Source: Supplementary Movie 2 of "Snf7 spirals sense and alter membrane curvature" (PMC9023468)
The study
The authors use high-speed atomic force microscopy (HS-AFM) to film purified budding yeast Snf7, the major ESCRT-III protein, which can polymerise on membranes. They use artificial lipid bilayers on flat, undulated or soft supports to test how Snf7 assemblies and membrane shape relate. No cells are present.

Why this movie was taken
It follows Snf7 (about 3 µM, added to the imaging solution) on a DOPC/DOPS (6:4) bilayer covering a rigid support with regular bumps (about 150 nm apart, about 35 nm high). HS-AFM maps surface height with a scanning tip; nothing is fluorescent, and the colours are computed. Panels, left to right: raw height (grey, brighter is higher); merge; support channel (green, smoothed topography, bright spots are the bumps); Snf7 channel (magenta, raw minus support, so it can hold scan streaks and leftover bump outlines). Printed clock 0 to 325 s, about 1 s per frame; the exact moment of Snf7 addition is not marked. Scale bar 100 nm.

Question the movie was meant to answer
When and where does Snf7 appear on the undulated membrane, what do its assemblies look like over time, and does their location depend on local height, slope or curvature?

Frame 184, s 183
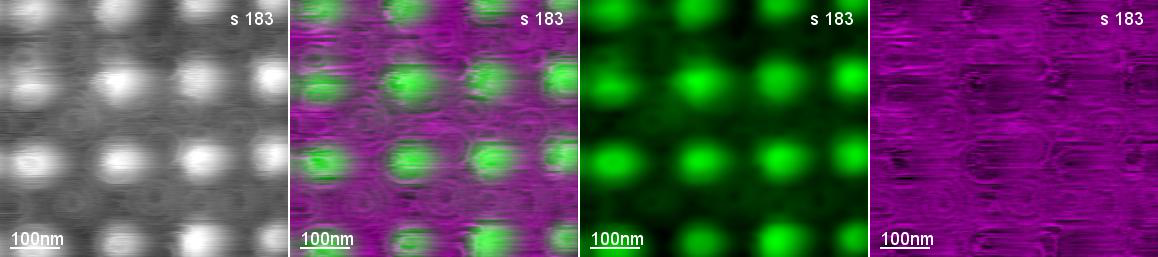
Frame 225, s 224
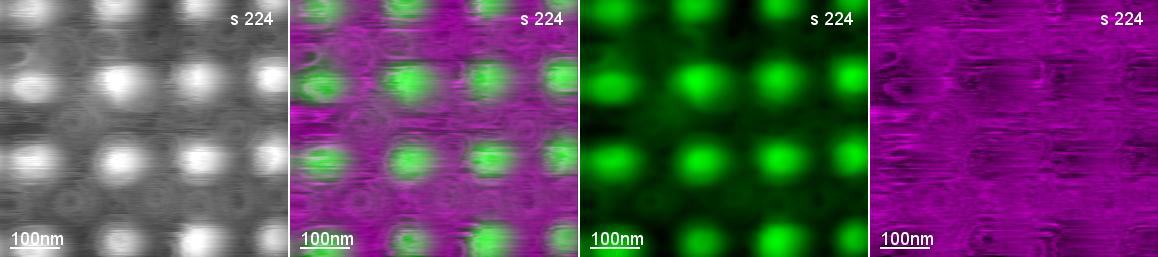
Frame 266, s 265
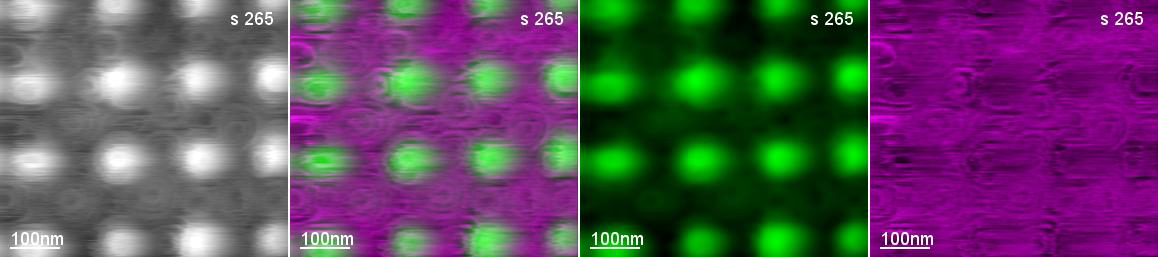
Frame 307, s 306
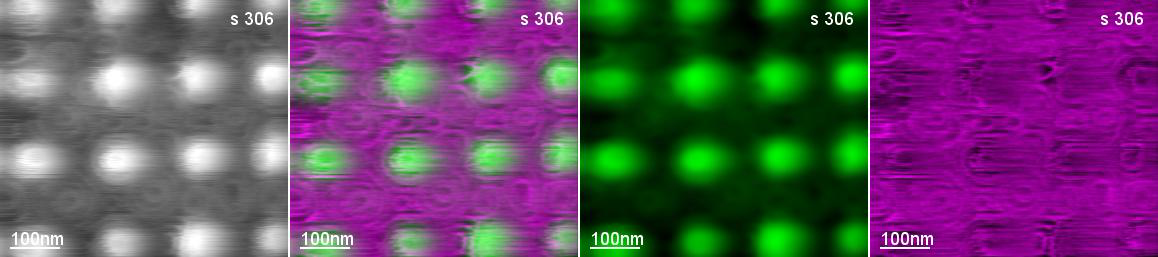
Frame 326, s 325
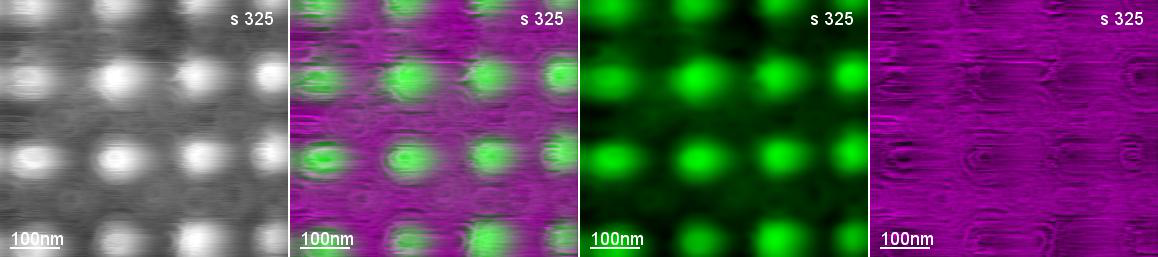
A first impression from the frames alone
Late concentric rings centred on bumps, after the pocket spirals. Frames: nested outlines concentric with a third-row bump become clear at about 278-325 s in the merge and Snf7 channel, and less clearly in raw height. A neighbouring bump shows a hollow, ring-like top from about 165-183 s and again late. None of these was present before Snf7. Pocket rings were recognisable by about 98-130 s. Inference: Snf7 may order later on convex membrane or wind around a whole bump, so the bump would template a three-dimensional spiral instead of excluding it. Tracking error or ringing centred on each bump could imitate this, because any bump-centred error is concentric too. The notes left the summits unresolved.

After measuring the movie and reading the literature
Snf7 rings on bumps: published, not late
Coils of the protein Snf7 probably wind around at least two of seven membrane-covered bumps in this movie, but they can be seen about two minutes earlier than the first reader thought, and the source paper already describes such "apical spirals".

Snf7 filaments coil into spirals on membrane. The first reader saw rings centred on bumps near the end of this movie and suspected either late ordering on convex membrane or an imaging error.

The weak point comes first. A test of ring shape alone was passed by 0 of 7 bumps, because the outline of a bare bump is itself round; it also missed 2 of 3 pockets with visible spirals, so it settles nothing. A second, laxer version failed its bare-bump control. Retrace or rotated scans do not exist. Ring geometry here therefore rests on the eye.

By eye, block averages of raw height show nested arcs on 2 of 7 bumps: the second of the third row and the right-edge one of the second row. The other five show single contours or fragments. None shows arcs before Snf7. The height change itself is measured: on 6 of 6 bumps the residual is 2.7-3.5 grey levels, against 0.66-1.18 for bare bumps that were blurred, shifted, smeared or rescaled. Ridge gaps are sometimes 17-24 nm, but too irregular to identify a filament. The left third-row bump has a true hollow top at 165-183 s only; fixed dots on brighter bumps are clipping.

Other movies make spirals the likely cause. Movies 4 and 6 show clear rings on bumps; Snf7-free bumps in Movie 1 show none. I put apical spirals at about 85% for the two named bumps and leave the other five open. One continuous filament, and templating by the bump, are inferred.

The late timing fails. Contrast reaches half its plateau at 68-80 s on 6 of 6 bumps and 4 of 4 pockets. Arcs are visible on both named bumps by 140-154 s, and the paper's own figure shows a contour round one of them at 158 s. One inner loop does sharpen after about 265 s. Contrast cannot date the moment a coil becomes ordered, so a short lag is not excluded.

The source paper reports the structure outright: apical spirals on bump tops, interstitial spirals between them, with sizes, positions and a drawing of the coil. For this movie it reports uniform coverage between 44 and 105 s. So the bump-wrapping idea is already published, and the late-onset idea is not supported. Later rearrangement remains possible, but pockets change too.

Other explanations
1) Bump-centred alignment, subtraction or edge error, about 8% for the two named bumps and more for the single contours on the other five. For: any smooth bump outline is circular, and sham bumps score at least as high on normalised ring shape. Against: sham contrast is 2-5 times weaker and shows no nested rings by eye; arcs are in averages without bare subtraction. 2) Feedback ringing or tip change, about 4%. For: scan-direction smear is stronger after Snf7; tip settings unknown; no retrace. Against: arcs above and below bumps, different on neighbouring bumps in one frame, none on bare Movie 1 bumps. 3) Truly later growth on convex membrane, about 3%. For: r3b2's inner loop sharpens after about s265; the initial narrow shape test gave r2b4 its highest score at s306-325, but with a misplaced centre, and this vanished with a wider centre search. Against: shared half-rise at s68-80, arcs by s140-158. 4) Hollow top as clipping: excluded for r3b1 at s165-183, likely for the fixed dots on brighter bumps.

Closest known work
PMC9023468 (source; opened): same protein, supports and structure; apical spirals are a main result. Nothing is left as new for the rings; the only difference is the first reader's late timing, which failed. PMC7260177 (opened): human CHMP4B, the Snf7 homologue, binds flat or positively curved membrane and forms spirals on liposomes; different protein, free vesicles and tubes rather than rigid bumps. PMC4073282 (search abstract only): conical membrane-deforming ESCRT-III spirals in cells; related shape, not templated by a rigid bump.

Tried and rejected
Ring-shape coherence with phase-scrambled surrogates: rejected, 3 of 7 bare bumps passed at p=0.03. Ring-shape coherence against 54 shams: 0 of 7 bumps and 1 of 3 pockets passed, so its null result is uninformative, but it gives no support. Radial amplitude mixes ring order with bump broadening. Fitted bare model at s0-39 was not held out. Pocket (204,70) overlaps the scale bar and is contaminated. Apparent ring shifts on r3b1 were not pursued: its dome moved by up to about 3 nm and streaking is heavy. Trace/retrace and rotated scans cannot be run.

